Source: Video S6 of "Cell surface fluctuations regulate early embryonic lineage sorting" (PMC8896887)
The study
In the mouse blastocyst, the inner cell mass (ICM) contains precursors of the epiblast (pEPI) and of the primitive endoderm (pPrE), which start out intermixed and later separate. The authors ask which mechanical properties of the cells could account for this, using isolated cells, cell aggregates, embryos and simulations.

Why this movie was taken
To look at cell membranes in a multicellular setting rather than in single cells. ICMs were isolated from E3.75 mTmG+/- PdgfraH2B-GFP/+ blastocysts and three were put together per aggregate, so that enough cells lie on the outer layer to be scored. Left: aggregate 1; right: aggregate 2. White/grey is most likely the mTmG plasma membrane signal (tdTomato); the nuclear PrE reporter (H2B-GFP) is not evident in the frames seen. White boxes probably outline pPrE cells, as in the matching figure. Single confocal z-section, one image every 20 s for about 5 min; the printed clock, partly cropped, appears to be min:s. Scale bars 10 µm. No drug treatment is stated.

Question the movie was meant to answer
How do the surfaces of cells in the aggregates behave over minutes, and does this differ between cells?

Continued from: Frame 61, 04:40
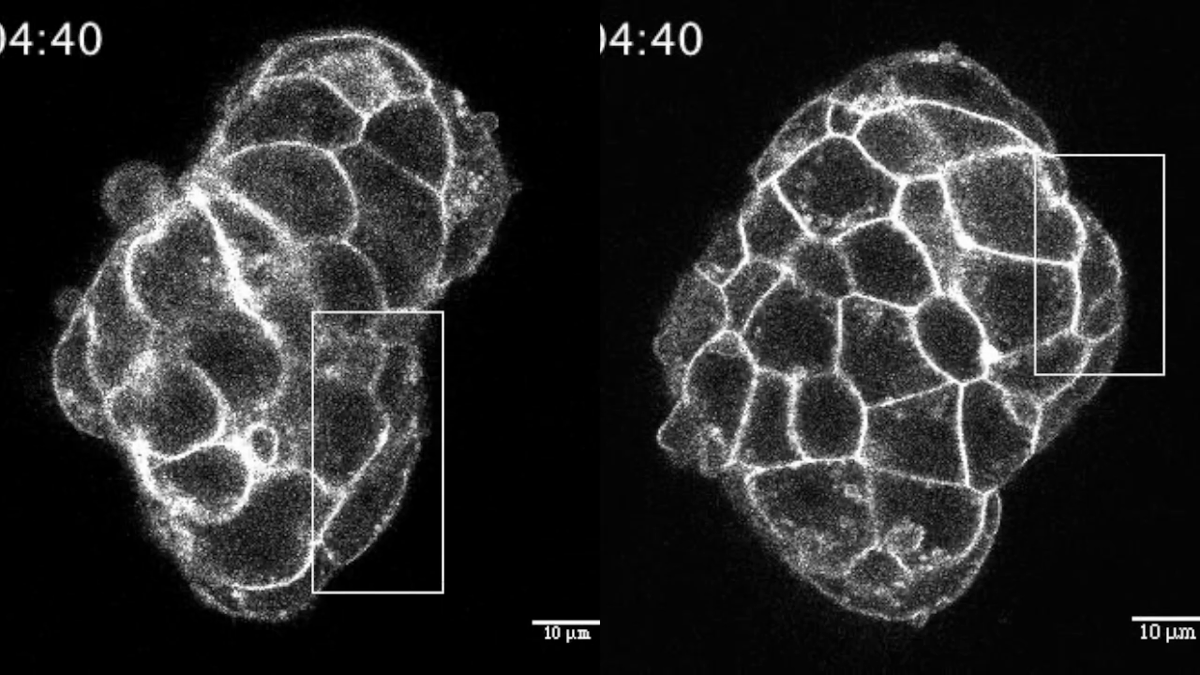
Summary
Epiblast and endoderm precursors in these aggregates cohere through adhesive contacts, while the actomyosin cortex tensions each cell and holds its membrane. Where that hold fails on a free surface, internal pressure can inflate a bleb; rebuilt cortex then pulls it back. In other cells, expansion takes about 10-30 s and retraction 1-2 min (PMC4632591), close to the speeds here. Neither actin nor myosin is labelled, so this mechanism is inferred from shape and speed.

In aggregate 2, the boxed outer cell carried a knob at 00:00, had a new bleb by 00:40, reduced it to a remnant between 02:40 and 03:00, and was nearly smooth from 03:20 to 04:40. Opposite it, a large lobe at 00:40 was gone by 01:40, a double lobe stood at 03:20, and an angular, partly retracted one at 04:40. In aggregate 1, the boxed edge stayed fairly smooth, whereas the upper group's outer cell was ragged at 02:00 and knobbed and pointed at 04:40. Interior cells of aggregate 2 kept their neighbours despite slow drift; in aggregate 1, one contact opposite the box faded from view after about 02:00, so neighbours there could not be followed.

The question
The movie answers this partly. Free surfaces of outer cells fluctuate within 20 s to about two minutes, by up to 4-5 µm per 20 s, while cell-cell contacts shift only about 0.3 µm: compare 00:00, 00:40, 02:00 and 03:20 in aggregate 2. Activity differs between outer cells, and within one cell over time, since the boxed cell blebs at 00:40 and 02:00 but is calm at 03:40 and 04:40. Whether this follows fate is not answered, because H2B-GFP is not evident. In four companion movies of isolated cells, the two with clear H2B-GFP blebbed repeatedly; of the two without, one blebbed intermittently and one stayed smooth. Blebbing therefore fits endoderm precursors but cannot by itself identify one. Five minutes without clear neighbour exchange also cannot show that fluctuations drive sorting.

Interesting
1. Swellings recur along one stretch of aggregate 2, opposite the box (00:40, 03:20, 04:40), always outside the same cell profile. That cell may have persistently weak membrane-cortex attachment. Confidence is moderate, because a thin overlying cell and tilt are not excluded. Fast volumetric imaging with labelled F-actin and ezrin, plus constitutively active ezrin, would test this.

2. Micrometre-sized membrane rings lie inside the lower cells of aggregate 2 and change number and shape (00:00, 00:40, 02:00, 04:40). They could be macropinosomes, endosomes, engulfed fragments or neighbouring protrusions cut in cross-section. Their presence is clear, but their identity is not. Fluid-phase dextran, Rab5 and LAMP1 markers, and mosaic membrane labels would separate these.

3. A bright spot where several cells meet near the boxed side of aggregate 2 persists from 00:00 to 04:40. It may be overlapping folded membrane or a tiny fluid pocket; microlumens occur in blastocysts (PMC6912163). Confidence is low, since the spot is saturated and a pocket should look dark if resolved. Extracellular dextran and super-resolution or electron microscopy would test this.

